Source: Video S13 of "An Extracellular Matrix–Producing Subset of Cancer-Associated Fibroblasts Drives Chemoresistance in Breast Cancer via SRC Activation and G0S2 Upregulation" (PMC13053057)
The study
The authors grow human triple-negative breast cancer cell lines and primary cancer-associated fibroblasts from breast tumours, alone or together, in 3D collagen gel inside microfluidic "tumor-on-chip" devices, with or without chemotherapy, and film cell survival and death.

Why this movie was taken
It shows fibroblasts cultured alone, without drug, as the untreated comparison for drug-treated fibroblast movies. The cells are primary extracellular matrix-producing myofibroblasts (ECM-myCAFs) from one donor, patient #3, in type I collagen; no cancer cells are present. Grey is transmitted light, in which the fibroblasts are unstained. Green is a caspase-3/7 reporter added to the medium; cells turning green indicate apoptotic cells. Single panel, 5x objective, 37°C. Filming began after the gel had set and the chip had been incubated for roughly 6-15 h. The printed clock runs from 0 to 70 h over 71 frames, so about 1 h per frame (the methods state acquisition every 30 min; the caption gives 72 h). Scale bar 100 µm.

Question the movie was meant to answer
How do the shape, movement and caspase-3/7 signal of these fibroblasts behave over about three days in gel without drug?

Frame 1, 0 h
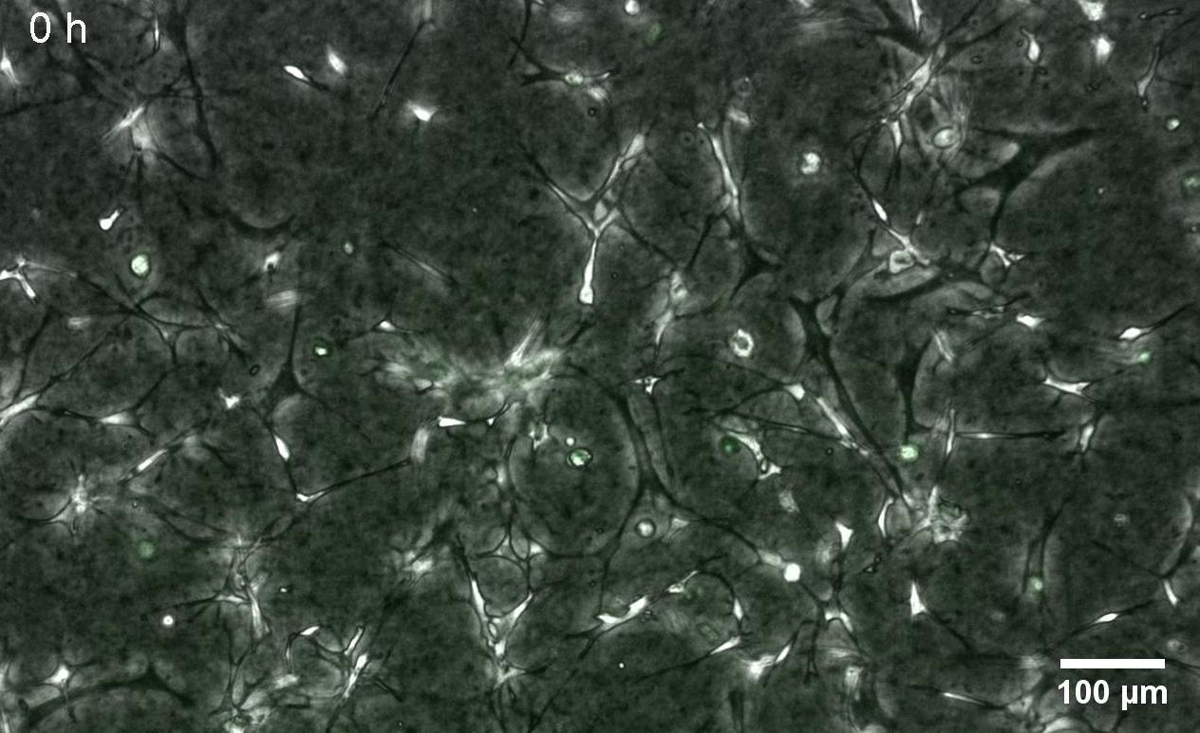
These are primary ECM-myCAFs from one breast tumour, embedded alone and without drug in a 3D collagen I gel. Myofibroblasts of this kind grip collagen fibres through integrins and pull on them with actomyosin stress fibres; in other gels this traction lets them spread, migrate, align fibres and deposit new matrix. The reporter in the medium lights up only where executioner caspases 3 and 7 are active, so it marks cells committed to apoptosis. The movie asks how much death and movement these cells show by themselves, the baseline for judging the drug.

After roughly 6–15 h in the gel, most fibroblasts have already attached and spread: they are spindle-shaped or stellate, with long thin processes, many over 100 µm, that meet neighbouring cells in a loose network around cell-free collagen. Cells look bright or dark probably because they lie at different depths. The fibrous-looking halos around some cell clusters could be collagen gathered by traction, though out-of-focus cells would look similar.

A small minority are compact and round, and several of these carry reporter signal, including one in the close-up inside a ring of extended processes. They probably died from handling or failed to anchor. The elongated cells are largely reporter-negative, so the population starts out mostly viable.

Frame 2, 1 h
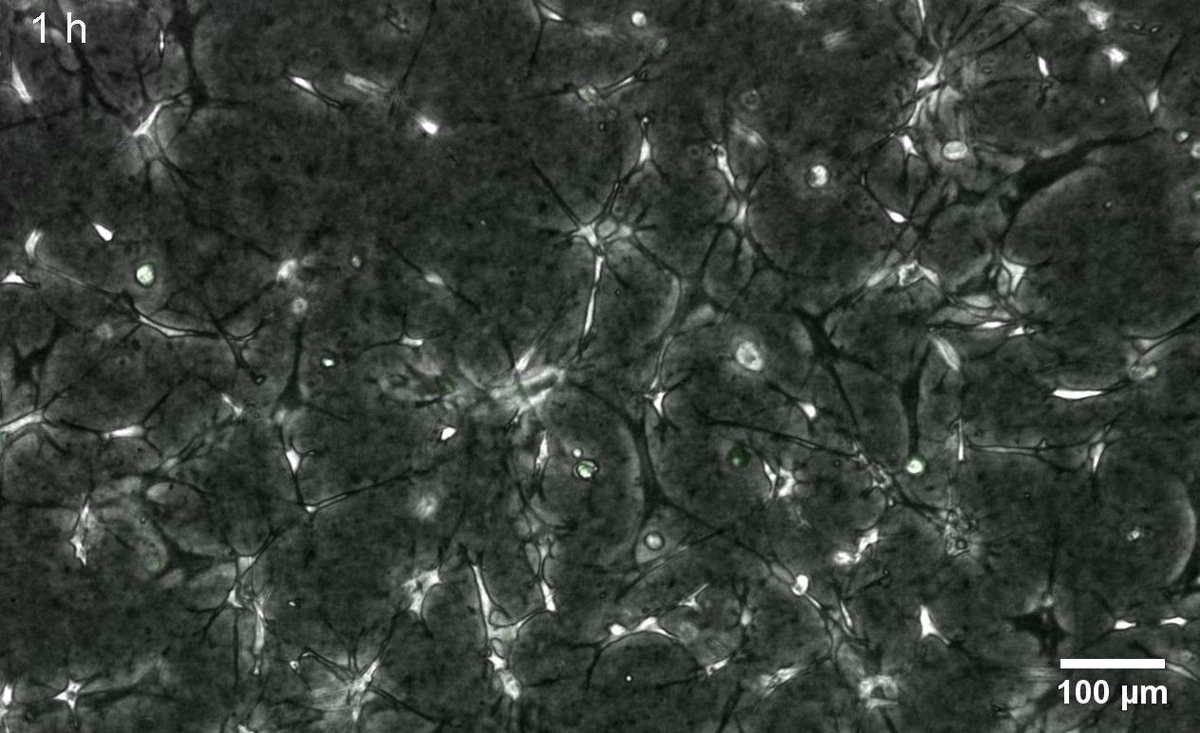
The fibroblasts are remodelling their shape quickly while keeping the overall network, as expected of living cells that constantly extend, pull on and release their processes. In the close-up, a large multi-armed cell has thinned and apparently shortened its long diagonal process, while the cell curved around a reporter-positive body has drawn in an arm and become more compact. Elsewhere, arms have lengthened, bent or disappeared. Probably Rac-driven protrusion and Rho/ROCK-driven contraction alternate within each cell as adhesions to collagen form and let go, although a small focus change would hide or reveal some thin processes.

The round reporter-positive bodies keep their places relative to one another, allowing for a shift of the whole field by about 15 µm, which fits cells already dead or dying and no longer pulling. No elongated cell clearly turns on the reporter. The hazy fibrous halo in the centre shows some sharper, cell-like edges but keeps its extent, so gathered collagen and out-of-focus cells both remain possible.

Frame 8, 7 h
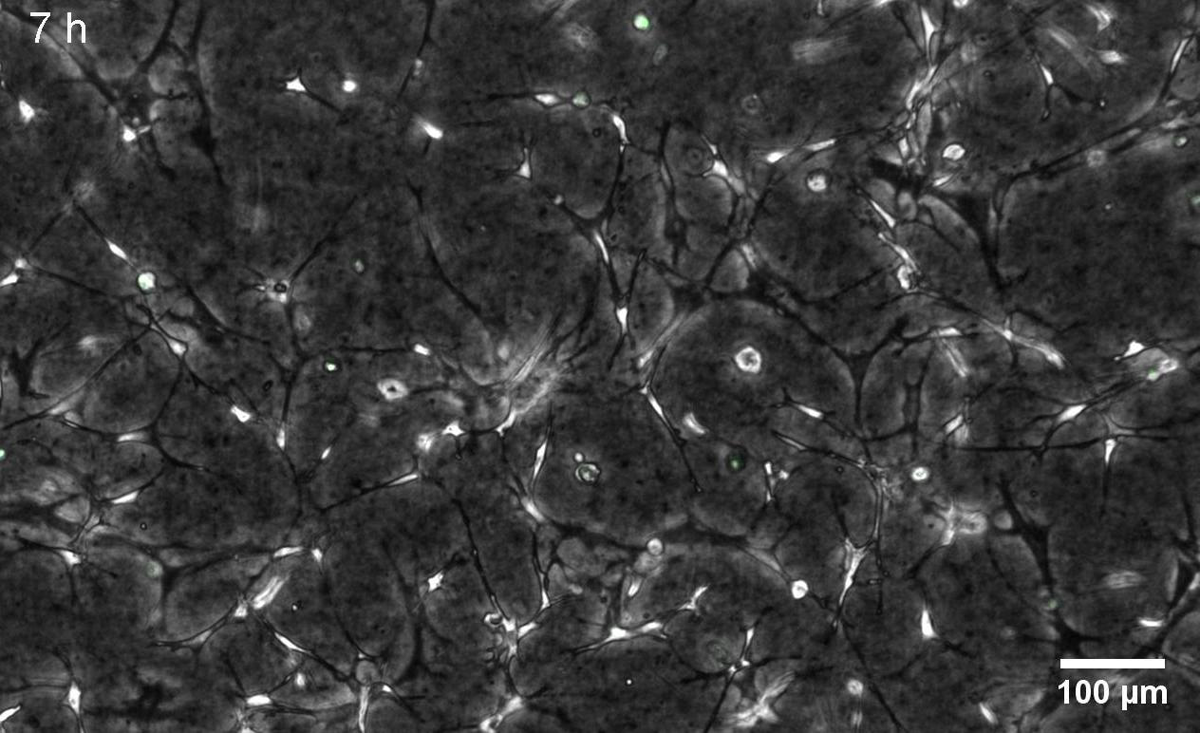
The fibroblasts are migrating as well as reshaping. Over six hours many spindle bodies change place, and the large star-shaped cluster in the upper centre loosens into separate elongated cells. Near a faintly reporter-positive body toward the lower right, broad fibroblasts crowd in: one keeps its bulk just below the body, while by 5–7 h another lies up to about 100 µm above it, stretched thin beside the body. These are probably two cells sharing the same stretch of collagen, although one could have passed while another took its place. The rounded bodies stay nearly still, so this is cell movement rather than whole-gel drift.

One already rounded cell at the upper edge turns caspase-3/7-positive around 6 h, while older positive bodies fade. The body inside the central ring of processes drops to near background between 4 and 5 h, after the diffuse background had already gone by 2 h, so leakage from a dead cell fits better than bleaching alone. Loss of signal is not recovery. Elongated cells remain essentially negative.

The central fibrous halo persists as radiating streaks, so gathered collagen remains possible.

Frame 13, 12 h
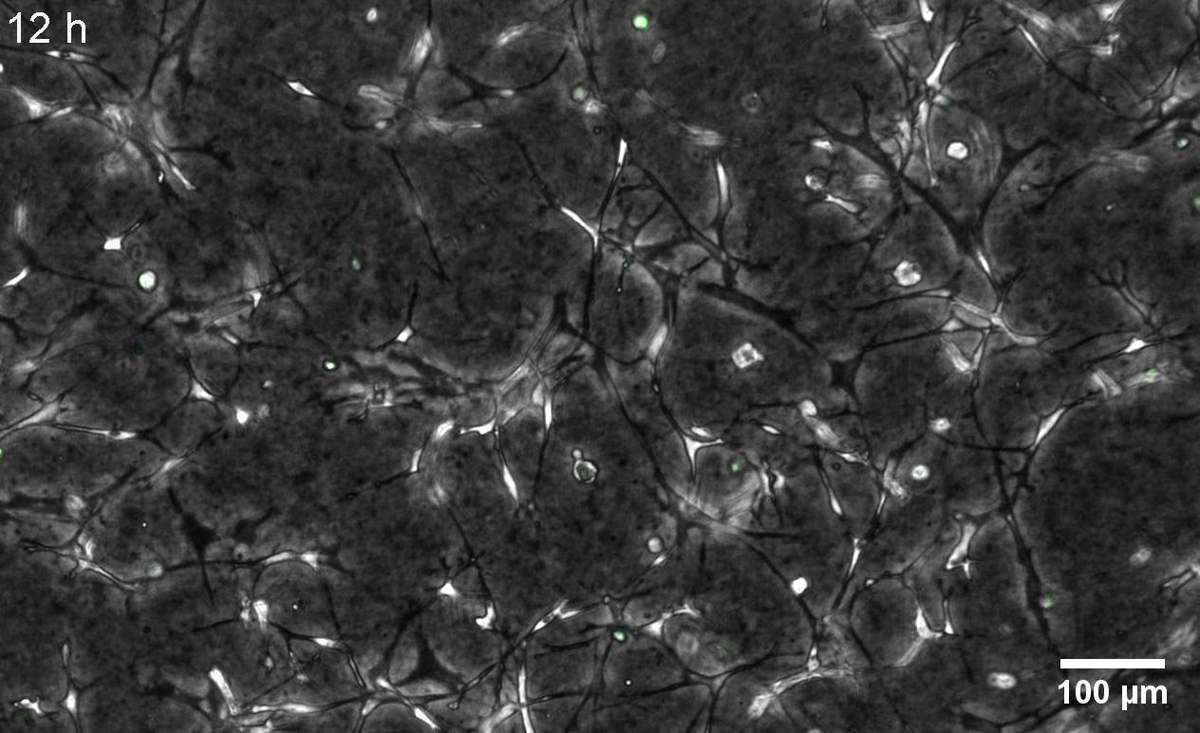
The fibroblasts keep exchanging partners, so the network persists while its links turn over within hours. In the close-up, a process arching over a bright, reporter-negative rounded cell flattens into a nearly straight cable by 11–12 h, as expected if actomyosin pulls it taut between anchored ends. Below, a star-shaped cell settles beside the faint reporter-positive body by 10 h, and fibrous streaks surround that body at 12 h. The central streaks also extend sideways, and others appear near regrouped cells. This fits collagen being drawn in by traction, though cells in other planes could look similar.

One death event stands out near the lower centre: weak caspase-3/7 signal appears at 8 h where an elongated cell lies, and by 11–12 h it marks a compact, brighter body. Either that cell rounded up or a small neighbour died against it. Elsewhere, spindle cells stay reporter-negative and older positive bodies hardly move, so untreated death remains sporadic and does not stop the others from migrating.

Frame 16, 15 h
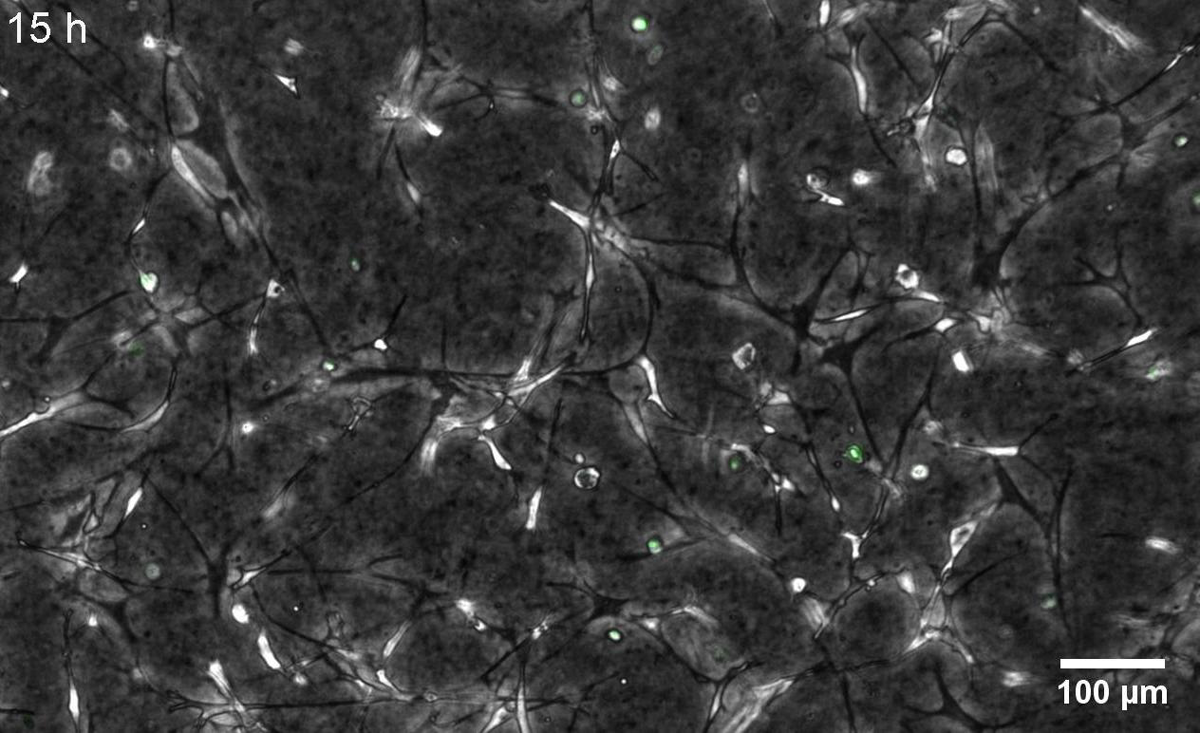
The fibroblasts keep rebuilding their network, probably by anchoring new processes in collagen and pulling on them. In the close-up, a broad fibroblast extends a long diagonal process, over 200 µm, mostly between 12 and 13 h, reaching toward a small reporter-positive body. Farther down, a thin fibroblast touches the round reporter-positive body by 15 h, and that body, round until 14 h, becomes notched. The live cell may be pulling or pressing on the remnant, though overlap could look similar.

The streaks near the centre give way to a long, nearly straight process, and those around the faint positive body are mostly gone by 15 h. Because they come and go within hours, they now look more like broad or out-of-focus cells than lasting collagen bundles.

By 14 h caspase-3/7 becomes active in two new places: a body already rounded at 12 h, and a speckled body, brighter at 15 h, where elongated cells had lain. Death remains scattered, and nearby spindle cells stay reporter-negative and motile.

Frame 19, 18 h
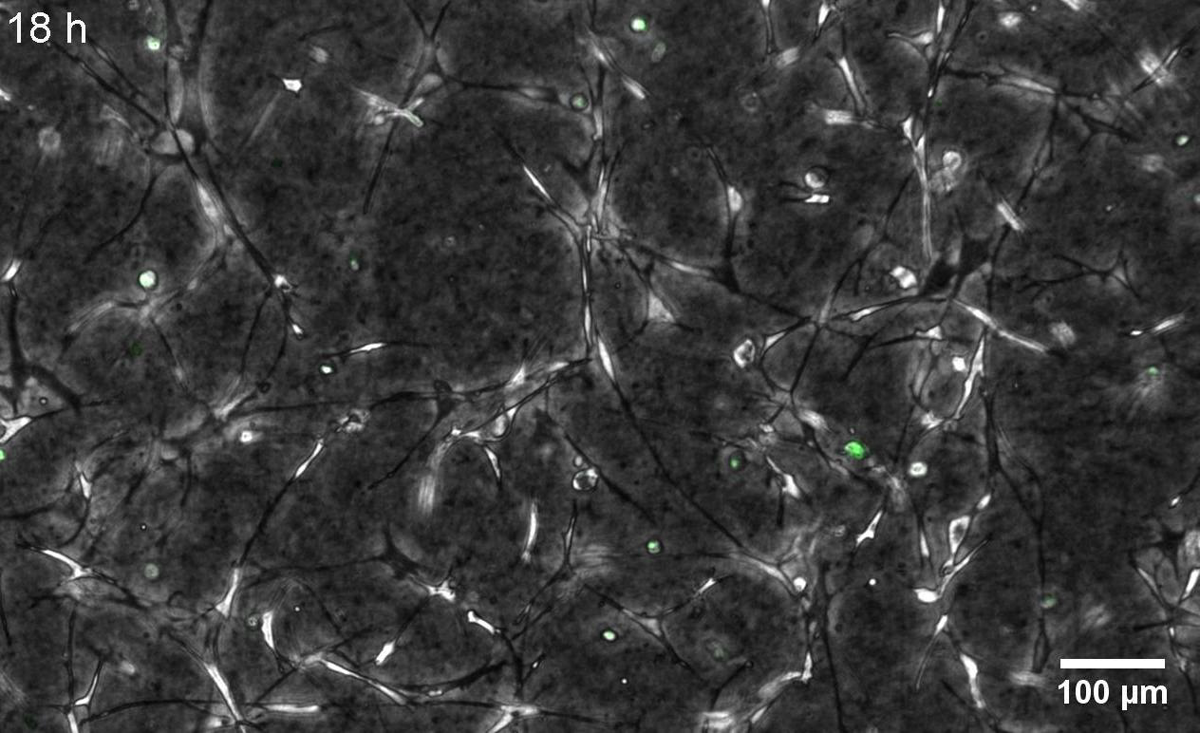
The fibroblasts keep their network while individual members move and change shape, fitting repeated anchoring, contraction and release without drug. In the close-up, two broad, multi-armed cells share the top at 15 h. By 17 h probably one of them has drawn in its arms and lies about 50 µm farther down; by 18 h no such body remains there, so it has thinned, moved on or left the focal plane. Meanwhile the broad diagonal cell beside the reporter-positive body that looked notched gives way to a thin, nearly straight process over 200 µm long, which meets other arms at a round, reporter-negative body. That straightness suggests tension between anchored ends.

The speckled body that turned positive around 14 h fills with stronger caspase-3/7 signal by 18 h without moving, so reporter product is still accumulating. An already rounded body at the upper left also becomes clearly positive by 17 h. The body touched at 15 h is round again by 16 h and stays put, so its notch was probably overlap rather than lasting damage or pulling. Elongated cells remain essentially negative.

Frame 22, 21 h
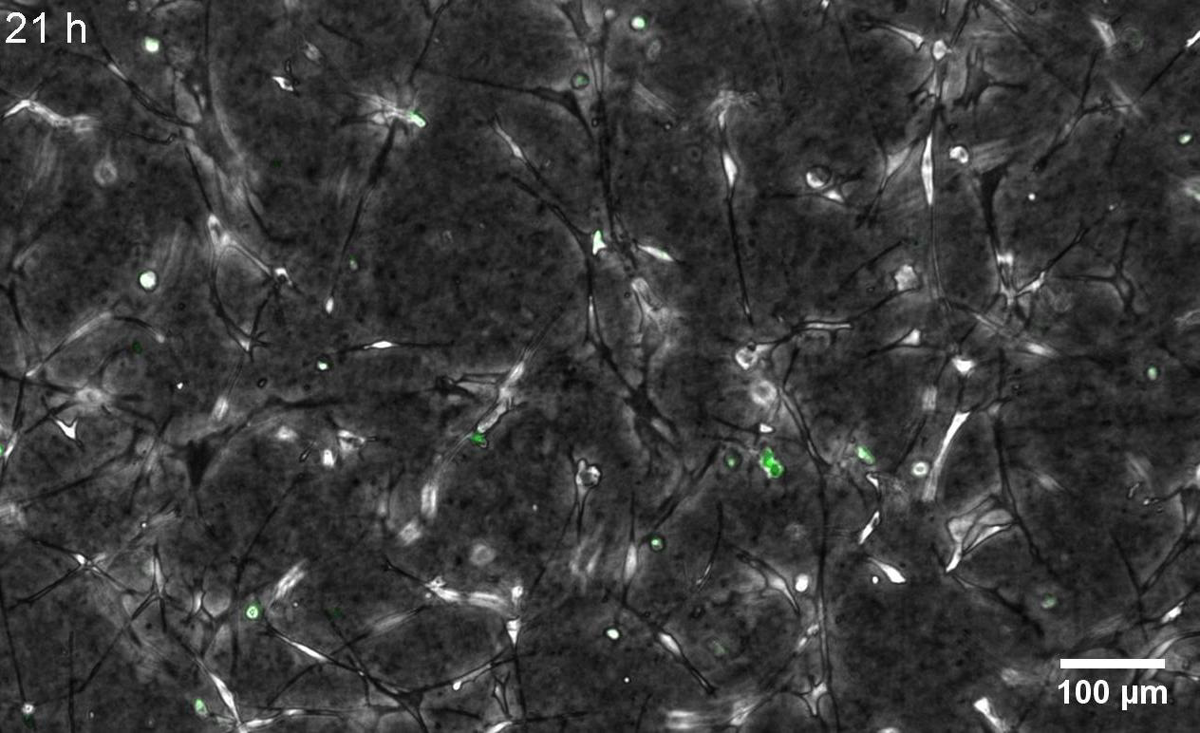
A fibroblast that was spread until now has probably entered apoptosis, the clearest such case so far. In the close-up, a small angular cell with processes lies beside the old faint reporter-positive body at 18 h. By 19 h it has gone, and a speckled caspase-3/7-positive body sits within about 20 µm. By 21 h this body is brighter, compact and lobed; in mouse fibroblasts, executioner caspases cleave ROCK1 and so drive forceful contraction and blebbing [PMC8087448], which would give this shape. The nearby body that was filling with signal at 18 h has shrunk and dimmed, perhaps leaking reporter as its membrane fails. A positive body at the upper right goes faster still: it swells and brightens at 20 h and is lost by 21 h.

Other new positives appear, including one beside a broad spindle cell (faint at 20 h, clear at 21 h) and an elongated body in the upper-left star-shaped cluster, so caspase activation is not confined to cells that have rounded.

Most fibroblasts stay reporter-negative and motile: the long diagonal process is lost by 20 h, and a star-shaped cell nearby probably advances about 40 µm in the last hour while elongating. Death remains a minority outcome, but is more frequent here.

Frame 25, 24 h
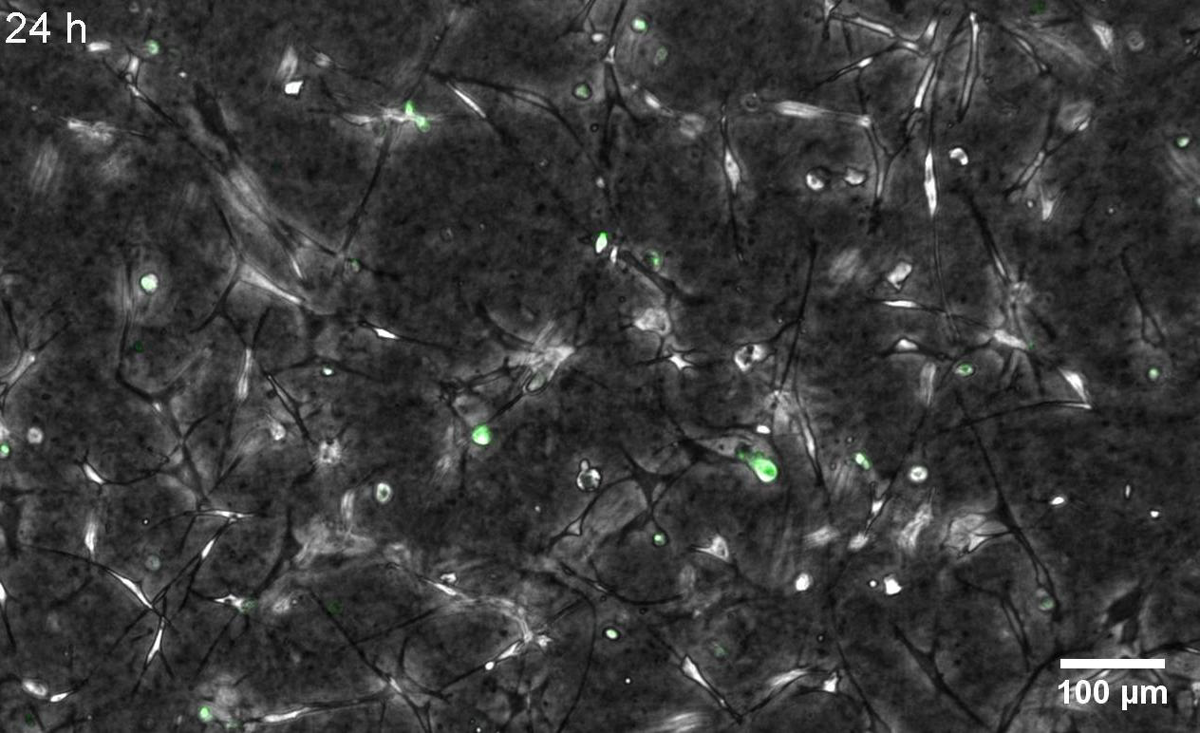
Several fibroblasts that had begun dying move further through apoptosis, while live neighbours keep rebuilding the network around them. The lobed caspase-3/7-positive body near the centre loses its lobes and swells into a smooth teardrop by 24 h, so its active blebbing has probably ended. The irregular positive body beside the broad spindle cell brightens at 23 h and is round by 24 h, suggesting loss of adhesion and continuing reporter cleavage. At the upper left, an already positive body enlarges severalfold at 22 h and is small again by 23 h, consistent with swelling and rupture. On the right, a compact, reporter-negative cell becomes smaller and turns positive only at 24 h.

Dead remnants also change. In the close-up, a round positive body loses its sharp outline between 21 and 22 h, leaving a speckled haze that a fibroblast touches by 24 h. Membrane rupture fits this abrupt loss, though displacement out of focus is possible. Fibroblasts can engulf apoptotic cells in other settings [PMC5712531], but uptake is not resolved here.

Nearby, a broad dark cell gives way to thinner crossing processes, and most elongated cells remain reporter-negative and motile.

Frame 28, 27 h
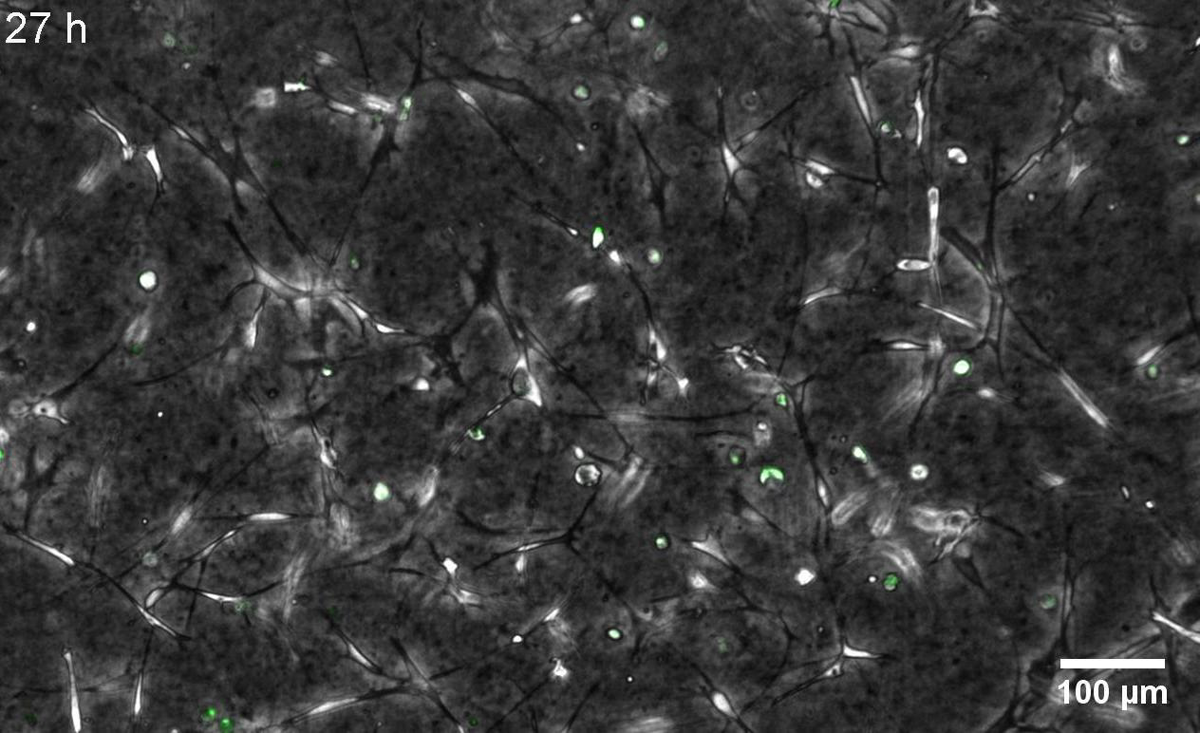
Dying fibroblasts are now breaking up and shrinking, while new cells enter apoptosis around them. The large caspase-3/7-positive body beside the broad spindle cell abruptly becomes a crescent between 25 and 26 h, losing its tail and its smooth outline. This probably reflects partial loss of contents after membrane failure. The small positive body left next to it is the old faint remnant, present since 0 h and only overlapped by the tail, so it is not a fragment of this cell. The round positive body left of centre shrinks sharply within one hour.

To the lower right, a compact, reporter-negative cell rounds up and loses its brightness as weak signal appears at 25 h, then becomes speckled and brighter by 27 h. Two other compact bodies also gain signal, so deaths continue without drug.

Live fibroblasts still reorganize around the remnants. The broad cell beside the crescent leaves thin processes by 27 h, and a broad star-shaped cell spreads near the centre. Just below it, another fibroblast's bright cytoplasm outlines a faintly signalling oval about 20 µm across at 26–27 h. The oval had no signal there before this cell arrived and shifts with it, so it is more likely the cell's own nucleus than an engulfed body.

